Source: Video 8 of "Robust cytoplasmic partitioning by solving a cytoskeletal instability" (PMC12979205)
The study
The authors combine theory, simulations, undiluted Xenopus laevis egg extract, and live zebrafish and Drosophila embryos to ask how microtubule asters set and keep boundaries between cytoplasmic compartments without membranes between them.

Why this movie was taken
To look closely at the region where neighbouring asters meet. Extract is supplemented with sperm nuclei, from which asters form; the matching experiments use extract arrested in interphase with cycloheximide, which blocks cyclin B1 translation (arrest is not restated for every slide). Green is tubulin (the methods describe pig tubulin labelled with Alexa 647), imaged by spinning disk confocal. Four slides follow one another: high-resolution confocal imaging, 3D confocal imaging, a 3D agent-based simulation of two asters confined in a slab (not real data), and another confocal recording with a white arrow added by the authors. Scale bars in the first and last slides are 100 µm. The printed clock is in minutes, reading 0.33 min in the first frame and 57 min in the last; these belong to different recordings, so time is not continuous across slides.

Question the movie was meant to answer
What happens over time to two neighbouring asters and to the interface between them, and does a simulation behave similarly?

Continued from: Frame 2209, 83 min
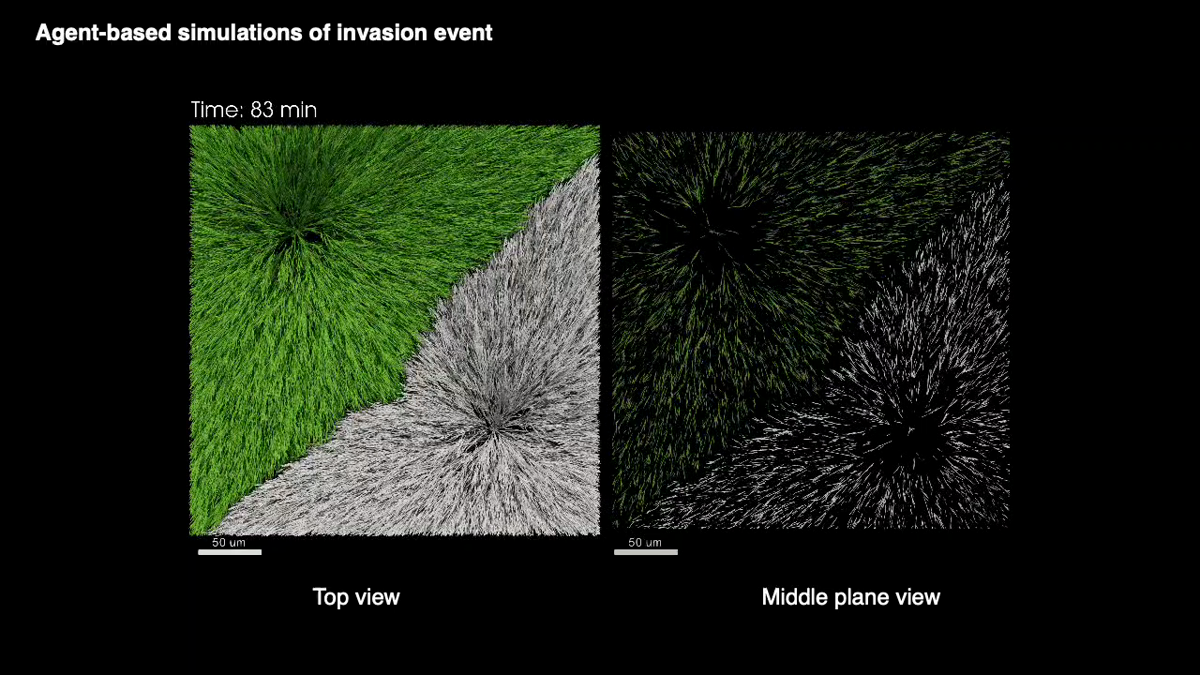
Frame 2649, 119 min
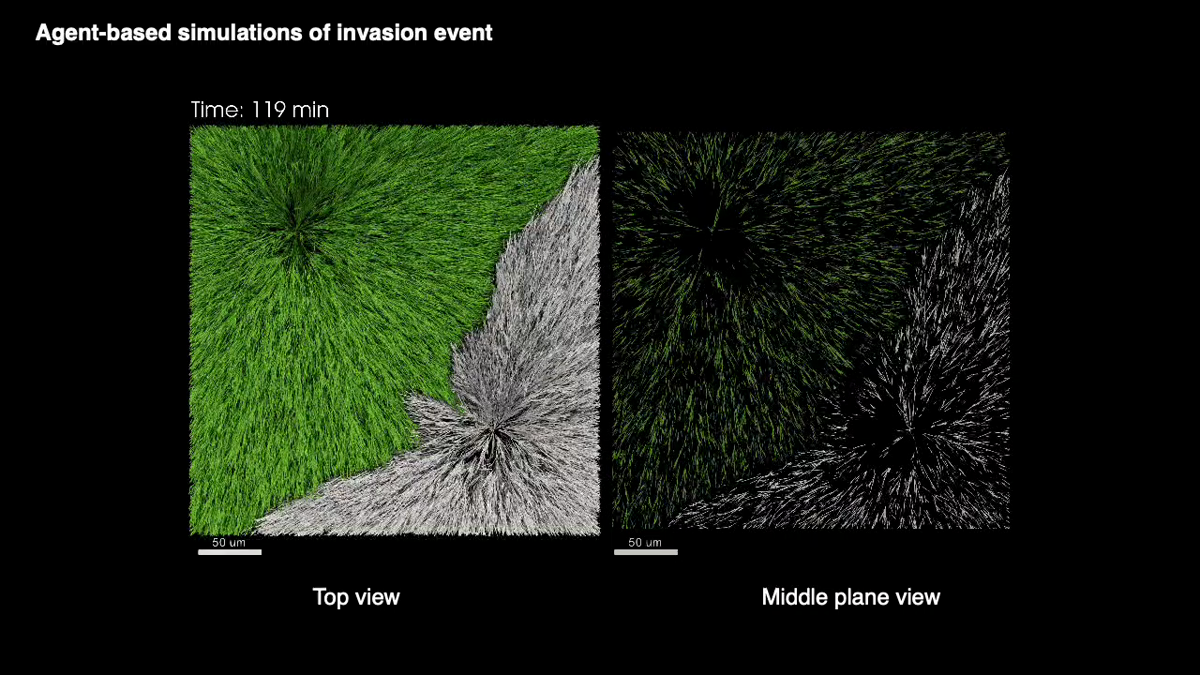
The takeover in the model is now clearly directional, so random drift has become a weaker explanation than at 83 min. The winning aster gains about 30–45 µm along much of the front, and along the line joining the centres its edge moves from roughly 90 to 40 µm from the loser's centre. Averaged over the interval that is still only about 1 µm/min.

Advance is uneven and speeding up. From about 95 min the winner cuts a notch beside the loser's salient. The notch deepens at about 1.5 µm/min until about 116 min, then closes some 20 µm in 3 min, to within about 20–25 µm of the centre. The salient's tip meanwhile barely retreats and narrows into a spur. One outer end of the interface hardly moves. Branching probably lets aligned microtubules in the spur sustain themselves locally, even as the winner outflanks them.

The loser keeps a radial array, so invasion still proceeds by replacement at the front. Its middle plane is sparse near the centre, which may leave fewer microtubules to suppress the invader and could explain why the notch accelerates as it gets close.

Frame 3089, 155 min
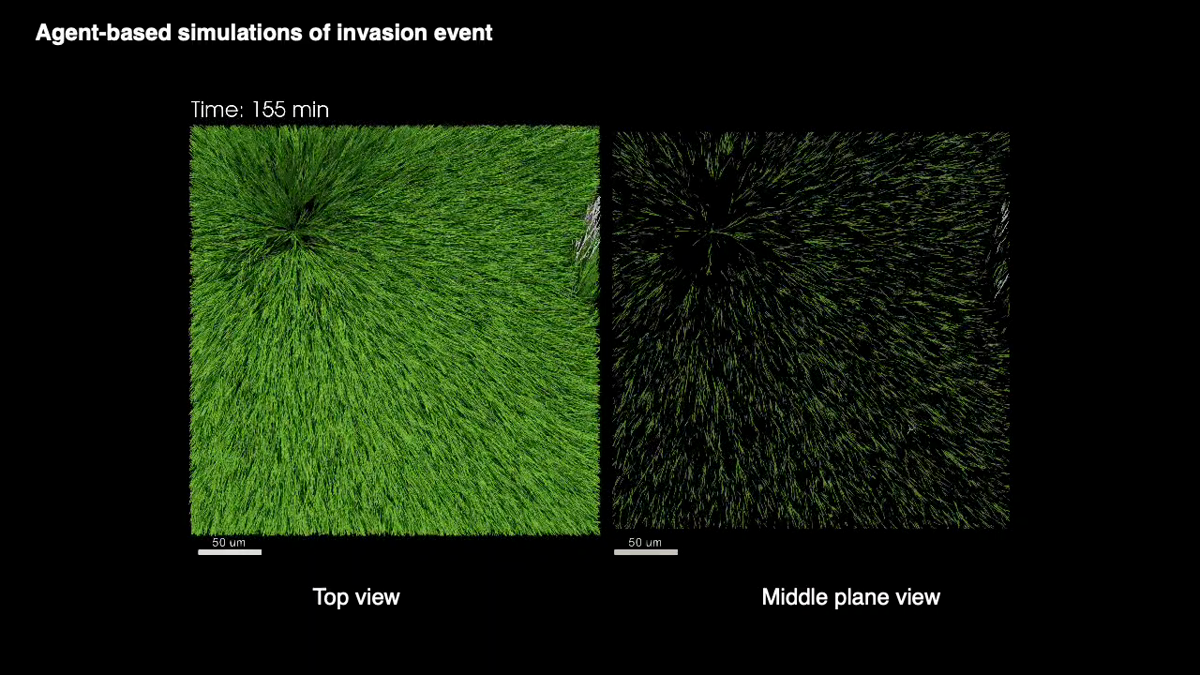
The winning aster breaks through its rival's centre, and a creeping takeover becomes a rapid collapse. The notch covers its last 20 µm in about 5 min and reaches the centre by 125 min. By 131 min the invading microtubules have fanned out behind it almost to the domain's edge, roughly 70 µm in 6–7 min. That is about 10 µm/min, approaching free growth and several times faster than the earlier frontal advance.

Polarity is a likely reason. On the facing side the two populations are antiparallel, but past the centre both point outward, so contact suppression should largely vanish. It cannot be the whole reason, because the notch was already moving at roughly 5–7 µm/min in the few minutes before it reached the centre, where the two arrays still opposed each other. The loser's sparse core probably offered little resistance.

The loser is split into remnants cut off from its centre. The lower ones, including the spur, are nearly gone by 143 min. The other is eroded largely from its inner end and is a sliver by 155 min, so local branching delays but does not prevent loss. The middle plane agrees, with the winner's array now filling nearly the whole depth-section. As in the first extract recording, the core fails before the outer territory.

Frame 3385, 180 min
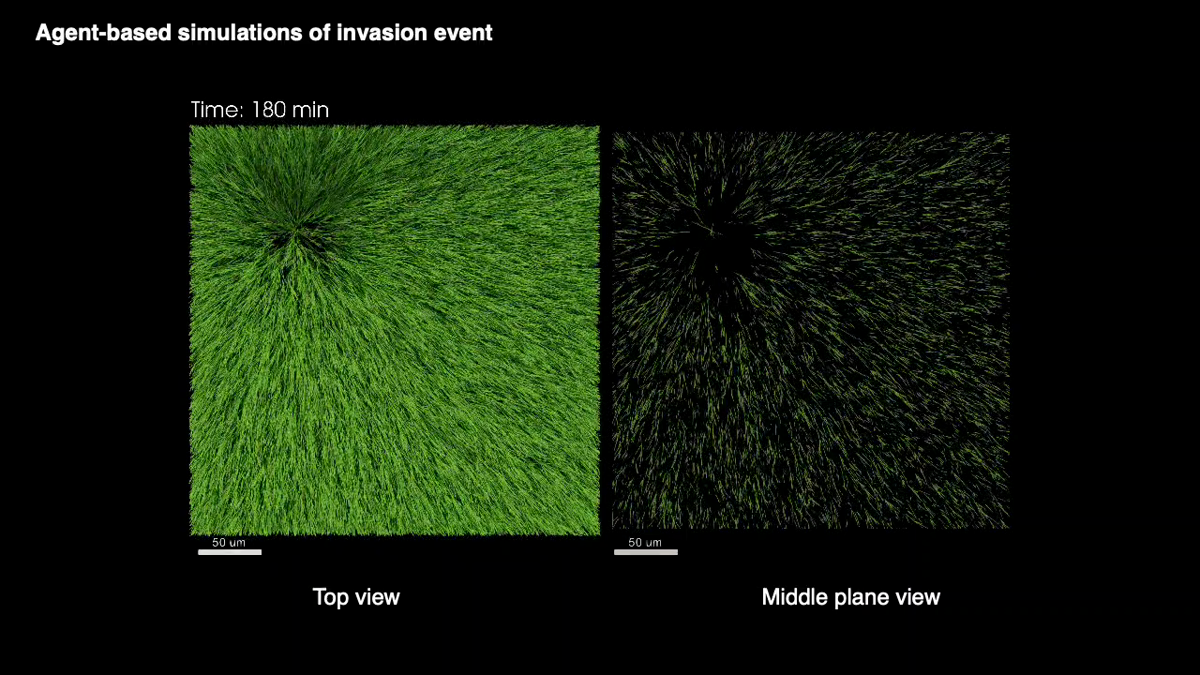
The winning simulated aster completes its takeover and then holds the whole domain as one radial array. The loser's last sliver is nearly gone at 159 min and absent by 163 min. No interface re-forms through 180 min, even though individual microtubules rearrange between views.

The losing centre seems to persist without an aster. On and off until about 179 min, clearest near 167, 172 and 179 min, the middle plane shows a tiny tuft of differently marked microtubules at its original position, but it never grows into an array. The model's centre therefore probably keeps nucleating, while surrounding microtubules suppress its few products before branching can amplify them. At the start, similar small seeds in empty space founded whole asters. This suggests that what the loser lacks is open territory rather than a nucleating site, which could also explain the extract's lack of recovery.

The winner's centre stays put with a sparse, fluctuating core. So takeover here does not need the focus shift seen in the extract, which may require forces this model omits.

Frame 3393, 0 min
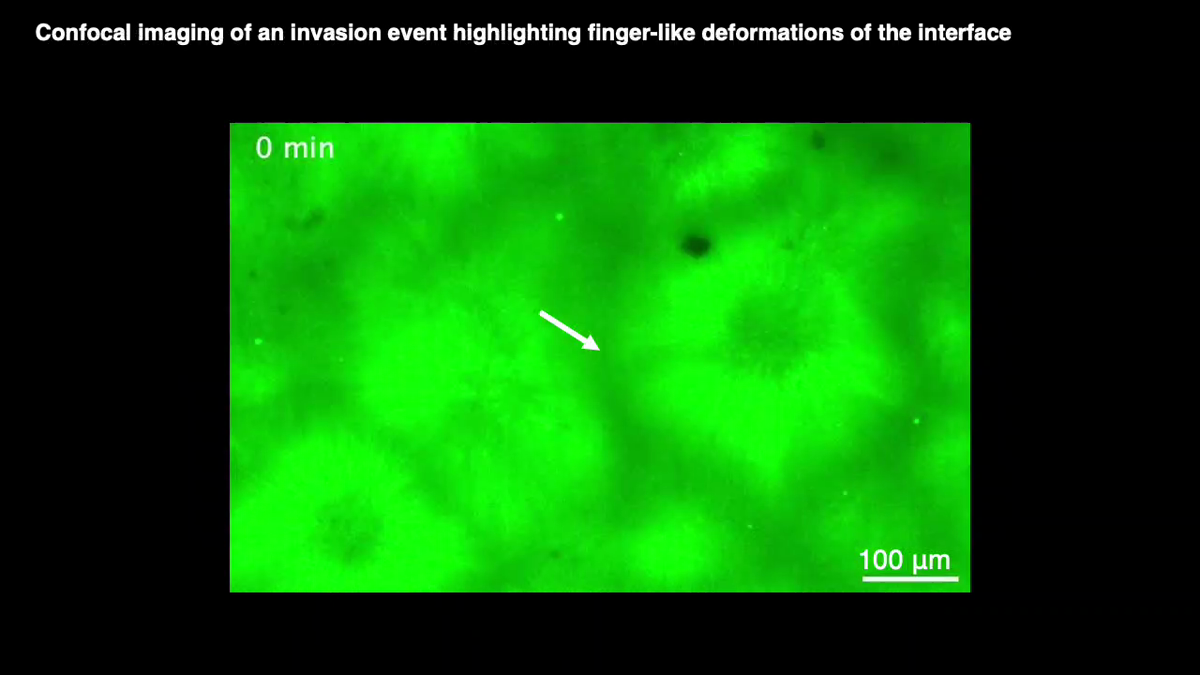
The recording returns to real extract, where several asters have already expanded and partitioned the cytoplasm, so 0 min marks the start of imaging rather than of aster growth. The arrowed boundary is intact: a diffuse tubulin-poor seam, very roughly 60–70 µm across, separates two asters whose centres lie about 300 µm apart. Contact suppression may keep it sparse, but a zone this wide could also be cytoplasm neither aster has yet filled. No finger crosses it.

The two rivals look unequal. One has a clear tubulin-poor core about 100 µm wide, fringed by radial microtubules and surrounded by a dense tubulin-rich zone. The other is broad and patchy, with no sharply defined core, so it may be less organized, or its centre may simply lie outside the focal plane. This does not yet predict a winner.

The first aster tapers to a point between its neighbours, so its outline already follows the surrounding boundaries. The model's notch and spur offer a precedent: finger-like advances here could arise from uneven, branching-amplified growth, although cytoplasmic flow could also bend the seam.

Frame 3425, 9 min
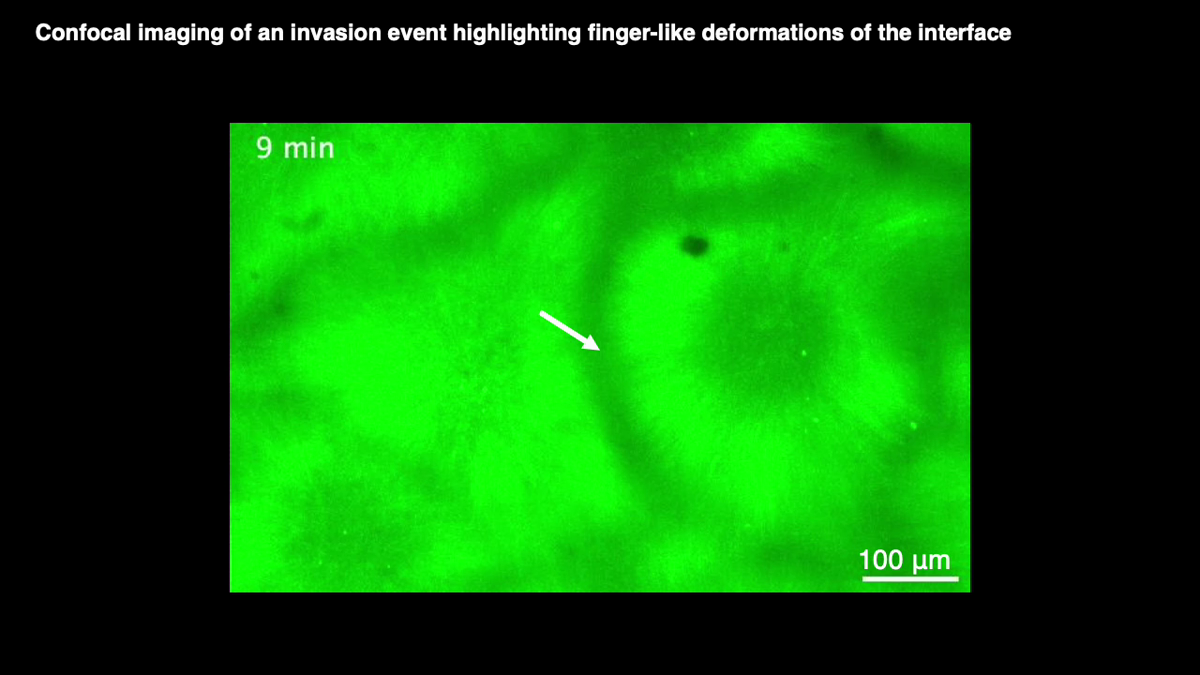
The asters are still growing into each other's remaining space, and the arrowed boundary sharpens rather than fails. The wide, diffuse seam narrows to roughly 45–50 µm and becomes a smooth arc, while its midline shifts by less than about 10 µm, so both asters fill in from their own side and neither wins ground. The rival extends radial microtubules along the other side, making its organization clearer than before. Part of the initial seam was therefore probably cytoplasm not yet filled, with contact suppression dominating only as the fronts close in.

The better-defined aster's tubulin-poor core widens from about 100 to 140 µm while its dense zone moves outward, and its pointed end broadens. Microtubule loss or organelle accumulation near the centre could explain the core.

Elsewhere, the seam between the rival and the smaller aster beside it largely fades by 9 min, and that aster's core becomes diffuse. This may be a separate invasion, though its direction is unclear. No finger crosses the arrowed interface yet.

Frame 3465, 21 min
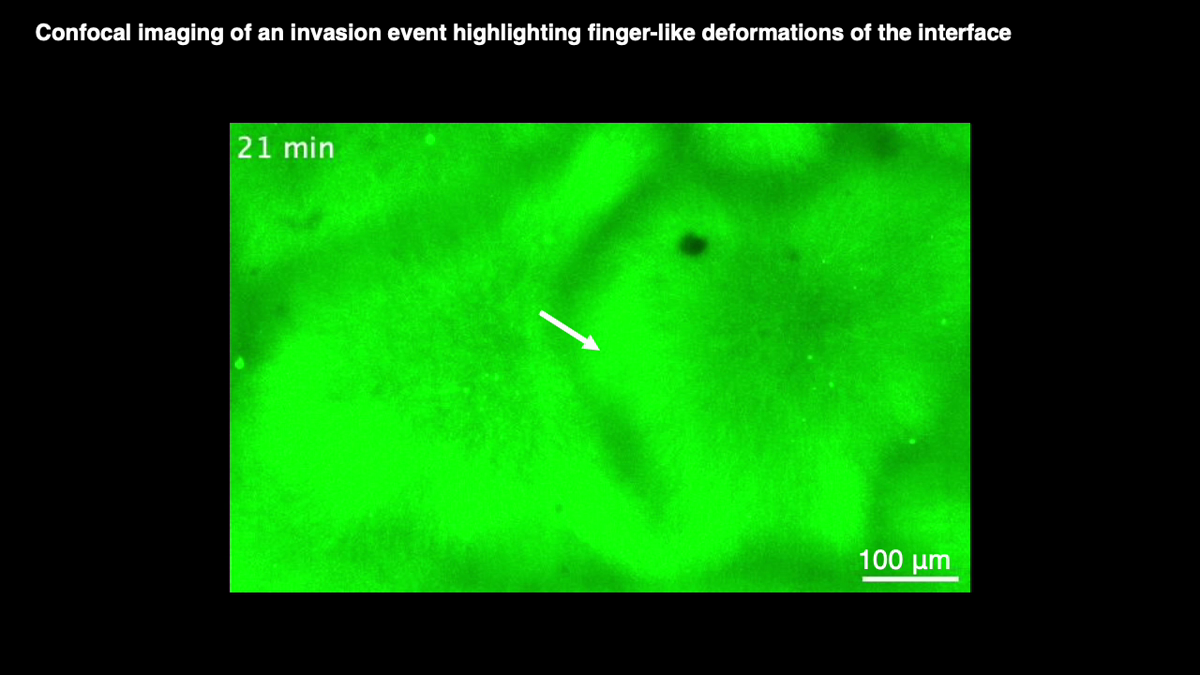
The arrowed boundary starts to give way locally, with the better-defined aster pushing a broad bulge into its rival. The front there advances about 25–30 µm by 21 min, and the seam ahead of it thins until it is barely visible. Just below, the seam stays tubulin-poor and nearly stationary, so the smooth arc becomes kinked: the first finger-like deformation here. A dark particle inside the advancing aster stays put, which argues against bulk flow carrying the boundary. Locally amplified nucleation outrunning contact suppression is more likely, although microtubule polarity across the thinned seam is unresolved.

The advancing aster's core widens and loses its sharp outline as its dense zone shifts outward, while its lower edge also fills formerly tubulin-poor space by about 15 min.

The rival is also merging with its neighbours. The small aster's core disappears and the seam above the rival fades, strengthening the case for separate invasions. The rival's own tubulin stays dense, so the arrowed contest is not yet decided.

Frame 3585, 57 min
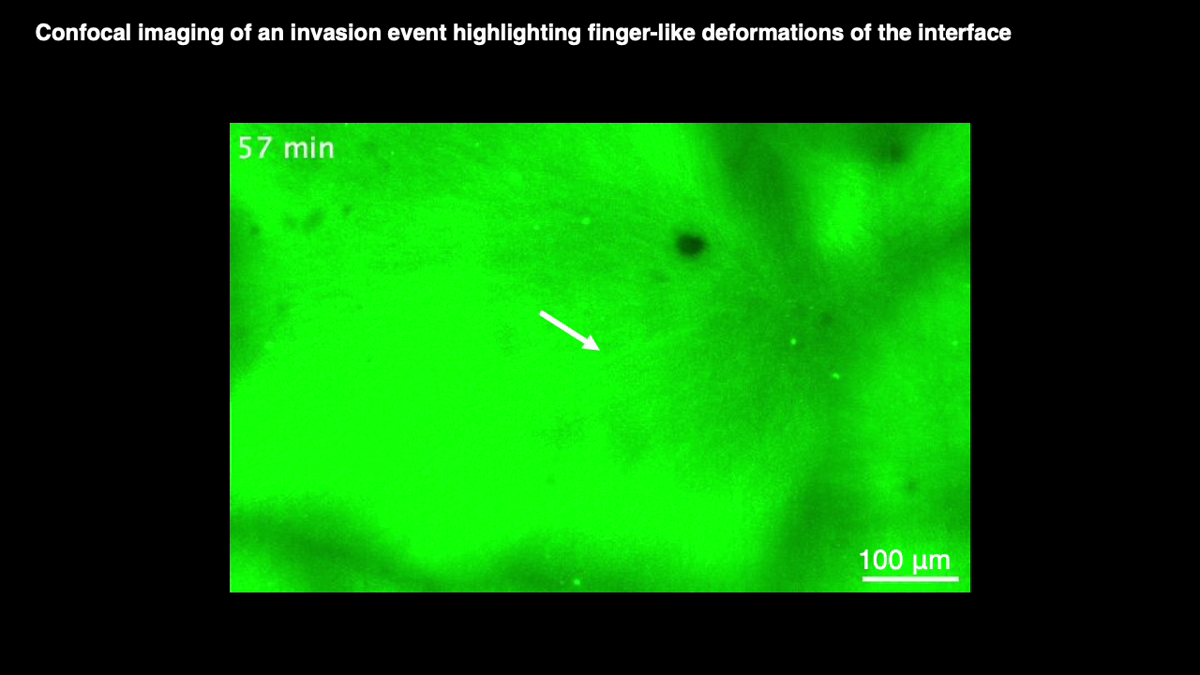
The better-defined aster takes over its rival: the bulge at the arrowed boundary grows into a wholesale invasion. The front beside the arrow jumps another 40–50 µm by 27 min and then dissolves. The stationary seam just below the bulge is outflanked, nearly gone by 27 min and absent by 33 min. The upper seam lasts longest, but it too is pushed 80–100 µm into the rival before it blurs away between about 39 and 51 min. By 57 min, fibres across the old interface and into the rival's former territory converge on the winner's centre, although saturated tubulin hides their orientation farther out.

The large dark particle beside the upper seam moves only a few micrometres, so local replacement through polarity-copying nucleation remains likelier than bulk flow there. As in the model, a local breach precedes broad collapse, but here it widens without a narrow finger.

The winner does not gain everywhere. On its opposite side, a neighbour's boundary moves about 65–100 µm toward its centre, and another neighbour extends toward it from above. A smaller dark particle travels about 75 µm into the winner's core, so inward transport, or a push from that upper neighbour, is at work on this side. The winner's focus becomes eccentric and seems to drift 30–40 µm away from the conquered territory, the reverse of the shift in the first recording. Winning therefore seems to depend on each local interface, rather than on an overall growth advantage.

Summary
Microtubule asters divide cytoplasm without membranes, and here these partitions prove unstable. Each aster probably expands by branching nucleation that copies microtubule polarity, while contact suppression stalls growth where antiparallel arrays meet.

In the first extract recording, two asters face each other at 0.33 min. The losing core is disordered by about 8 min, and by 24 min nearly all microtubules point toward the winner. In the 180 µm slab, the largest of at least five compartments absorbs two small ones by 15 min and advances 70–120 µm into two broad ones by 32 min; at 40.6 min its edge is a faint step, still advancing, and no seam has re-formed.

In the model, matched asters meet at 6 min and nearly stall. One aster's share creeps from 50% to 54% by 47 min and 57% by 83 min, then a notch forms and accelerates. It reaches the rival's centre by 125 min, and the winner holds everything by 163 min. In the last extract recording, a seam sharpens by 9 min, bulges by 21 min, and is replaced across its length by 57 min.

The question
The movie answers this partly. It clearly shows that neighbouring asters can form an interface that later fails, letting one replace the other (0.33–24 min; slab 0–32 min, though incomplete; last slide 9–57 min). The simulation does the same from similar starting sizes (6, 47, 125 and 163 min), so its rules are enough to produce invasion. In another run shown by the authors (Supplementary Video 3), the differently marked aster wins, also by breaching its rival's centre, so the winner is probably set by chance. Their stable version (Supplementary Video 11) shows no trend over 45 min.

The match is qualitative. The model holds for far longer, forms a narrow notch and spur, and keeps its focus still. Extract shows a broad bulge in the last slide, and focus shifts toward the invaded territory in the first slide but away from it in the last. Single-label tubulin cannot show microtubule origin or polarity across the seam, every slide was chosen as an invasion, and no perturbation in this movie tests the mechanism.

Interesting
1. Takeover accelerates around the rival's centre. In the model the notch speeds from about 1.5 to 5–7 µm/min just before reaching the centre, then spreads at about 10 µm/min beyond it (116–131 min). A sparse core and, past the centre, microtubules that are no longer antiparallel may both contribute. I am fairly confident of the speeds, less of the causes. Ablating one centre in extract while tracking EB1 comets would test it.

2. A defeated centre may survive but stay suppressed. In the model a tiny tuft flickers at the losing centre until about 179 min without regrowing. I am fairly confident there; in extract it is a guess. Labelling centrosomes, then locally clearing the winner's microtubules, would show whether the loser can regrow.

3. One aster can win and lose at once. By 57 min the last slide's winner has taken its rival's territory while a boundary on its opposite side has moved about 65–100 µm toward its centre. Local geometry or microtubule density may decide each contest. The movement is clear, but flow or focal plane could contribute, and a small particle does travel about 75 µm into its core. Tracking particles and EB1 polarity at every interface around one aster would separate these.

